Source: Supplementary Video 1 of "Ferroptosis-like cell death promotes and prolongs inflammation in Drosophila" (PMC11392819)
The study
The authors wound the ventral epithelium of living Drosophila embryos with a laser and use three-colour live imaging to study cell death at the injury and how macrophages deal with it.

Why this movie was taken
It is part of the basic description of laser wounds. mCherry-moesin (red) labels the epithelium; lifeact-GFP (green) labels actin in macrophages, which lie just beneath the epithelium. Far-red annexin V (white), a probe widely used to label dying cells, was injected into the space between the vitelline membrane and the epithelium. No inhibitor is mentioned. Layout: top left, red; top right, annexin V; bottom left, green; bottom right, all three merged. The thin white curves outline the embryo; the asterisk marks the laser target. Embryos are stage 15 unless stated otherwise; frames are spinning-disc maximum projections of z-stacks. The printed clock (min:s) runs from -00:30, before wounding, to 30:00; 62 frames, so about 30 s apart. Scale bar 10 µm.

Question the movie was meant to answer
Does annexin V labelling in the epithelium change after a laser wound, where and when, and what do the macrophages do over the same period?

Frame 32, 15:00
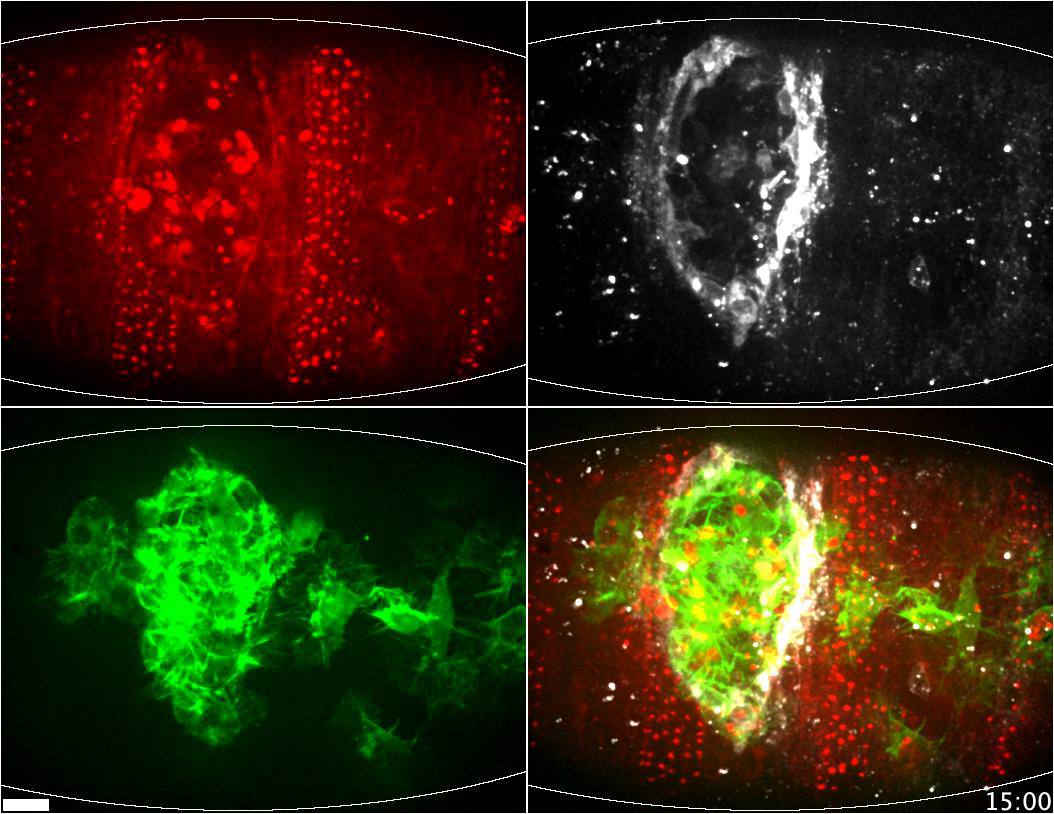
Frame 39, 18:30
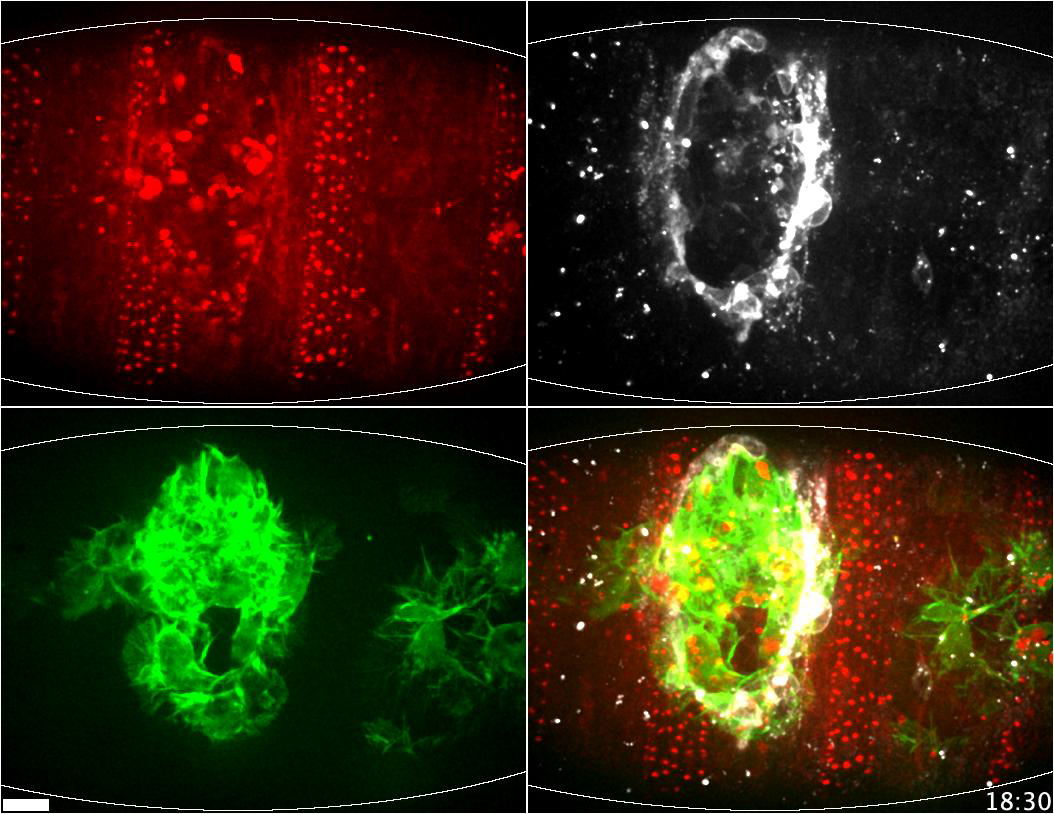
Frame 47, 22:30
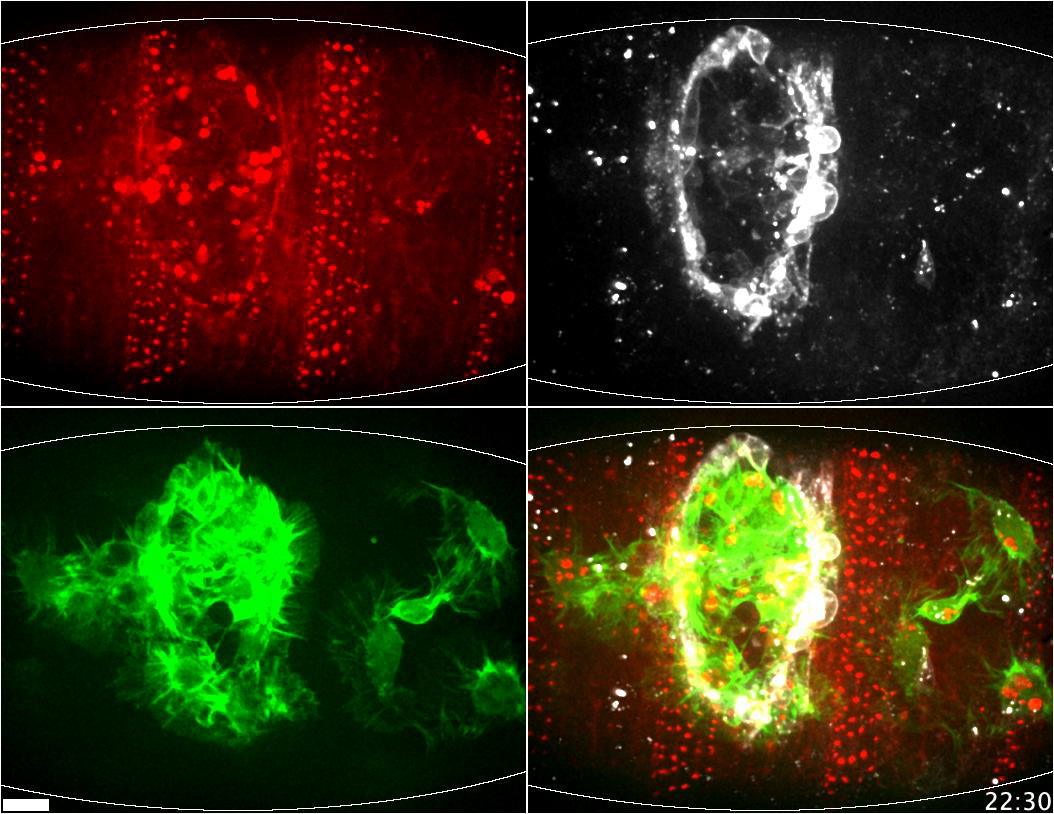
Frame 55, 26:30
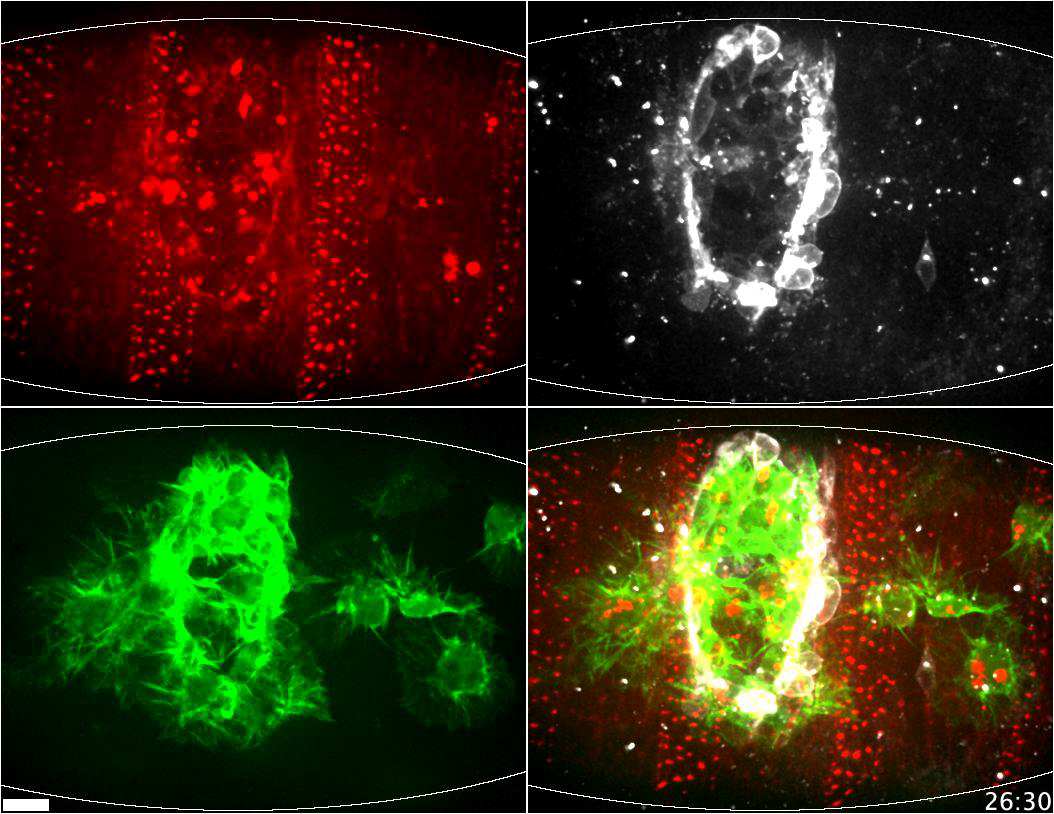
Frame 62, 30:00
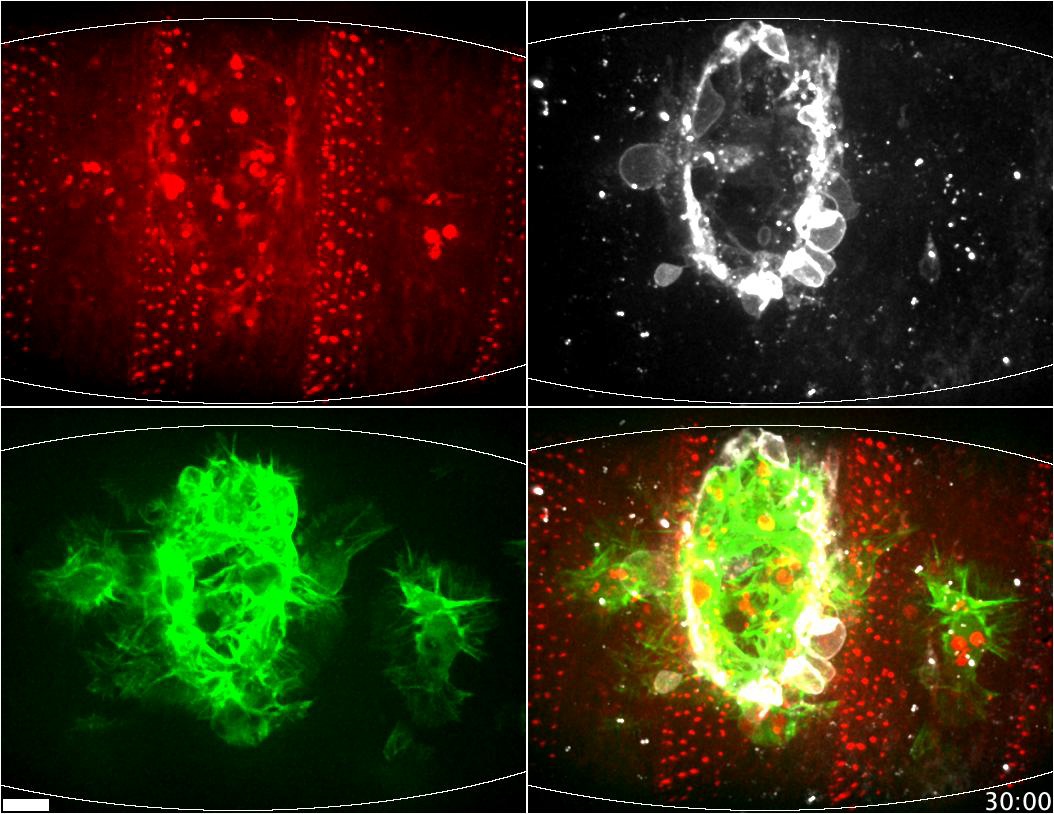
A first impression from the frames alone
A large annexin V-positive balloon appears within one 30 s interval, about 27 minutes after wounding. Frames: absent at 26:30, about 7 µm wide at 27:00 and about 10 µm by 30:00, with a smooth round outline, over tissue just outside the bright ring. No actin cup is visible, although a cargo-bearing macrophage lies beside it. Knowledge: necrotic cells can swell and form large blebs. Inference: a cell that survived the laser by nearly half an hour may be failing late, or an existing swelling may suddenly admit or expose ligand for the probe.

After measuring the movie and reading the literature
Late wound-edge balloon is a known dying cell
A dye-labelled balloon does appear beside the wound between two frames at about 27 minutes, but the paper's own figure already arrows it as a swollen dying cell pushed out of the wound edge; whether it moved into view or became labelled on the spot cannot be settled from this movie.

Why the balloon appeared so suddenly cannot be tested here: there are no z slices, no faster frames and no death dye in this embryo. What can be shown is as follows.

The balloon is real. In 1 movie, 1 round annexin V-positive body appears just outside the left rim between 26:30 and 27:00. Signal at its site is flat to frame 55 and doubles in frame 56, without stage or focus shift. Its diameter goes from about 6 to 9 µm, about a threefold rise in volume if spherical. No closed actin ring follows it.

The paper has already reported it. Fig. 1b shows this embryo at 30 min with an arrow on this very balloon, called an extruded annexin V-labelled wound-edge cell. Extended Data Fig. 3a says such cells balloon away from the edge in X, Y and Z. The text says death often comes tens of minutes after injury, with an example at 25-30 min in Fig. 2b. Balloons recur in 2 of 2 other annexin V wound movies opened. Fer-1 suppresses wound-edge labelling in Fig. 3.

For the sudden onset I lean, at about 55%, toward a tethered and already partly labelled corpse moving or bulging over the rim. Its first-frame rim is already three quarters of its final brightness, while 1 of 1 UV-killed cell measured in Video 2 took about 4 min to reach three quarters of its peak. It is pointed toward the rim. A balloon in Video 8 shifted around the wound tip between two frames, and the authors describe tethered, swinging corpses.

Several measurements go against this or weaken it. Rim brightness times area still rises about 2.7-fold after the balloon appears, so labelling is not complete at first sight. The Video 8 balloon also doubled in brightness after it moved. The fading of a lobe inside the rim, which first looked like the same corpse leaving, is no larger than that lobe's ordinary changes. Late failure in place, the reader's first idea, therefore keeps about 30%; sudden exposure of ligand on an existing swelling, about 7%.

The object is a known kind of dying cell, in the paper and arrowed there. What is left is the timing of one balloon and a caution: an annexin V body that pops up in a projection does not by itself date a cell's death.

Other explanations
(1) Late failure of a cell alive until about 27 min, swelling and labelling in place: about 30%. For: label and volume keep rising; the paper reports lipid peroxidation and death tens of minutes after wounding, Fig. 2b at 25-30 min. Against: three quarters of the final rim brightness within one 30 s interval, faster than 1 of 1 UV cell. (2) An unlabelled existing swelling suddenly exposing ligand or admitting probe: about 7%; no shadow seen in red or green beforehand, but neither would show it reliably. (3) Entry from outside the z-range, or a free vesicle: about 7%; ballooning in z is reported, but it stays beside the rim with a pointed end. (4) Focus, stage, splice or display artefact: under 1%. (5) Macrophage phagosome: under 2%.

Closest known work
PMC11392819 (source; opened): same embryo and object, with late death, ballooning, tethering and swinging described; left over is only the timing of this one balloon's appearance. PMC10657445 (opened): ferroptotic cultured cells swell, and PEG osmoprotectants delay permeabilisation; no wound. PMC8167089 (abstract only): ferroptotic nanopores and bursting, delayed by osmoprotectants. PMC10987646 (abstract only): NINJ1 in membrane rupture in ferroptosis.

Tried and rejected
Stage or focus jump. Earlier faint copy at the same site in smoothed, stretched frames 50-55: none seen. Enclosing actin cup and unlabelled shadow: none seen. Fading wound-side lobe as the same corpse: its fall is within its own frame-to-frame changes, so downgraded to weak. Scan for abrupt onsets: not specific, it also picks larger rises elsewhere. First circle fit was unreliable for frames 56-57 and was replaced by a check. Blob segmentation of Video 8 merged balloon and wound; circle fits in a check follow the balloon only from about frame 28, earlier frames being poor fits.

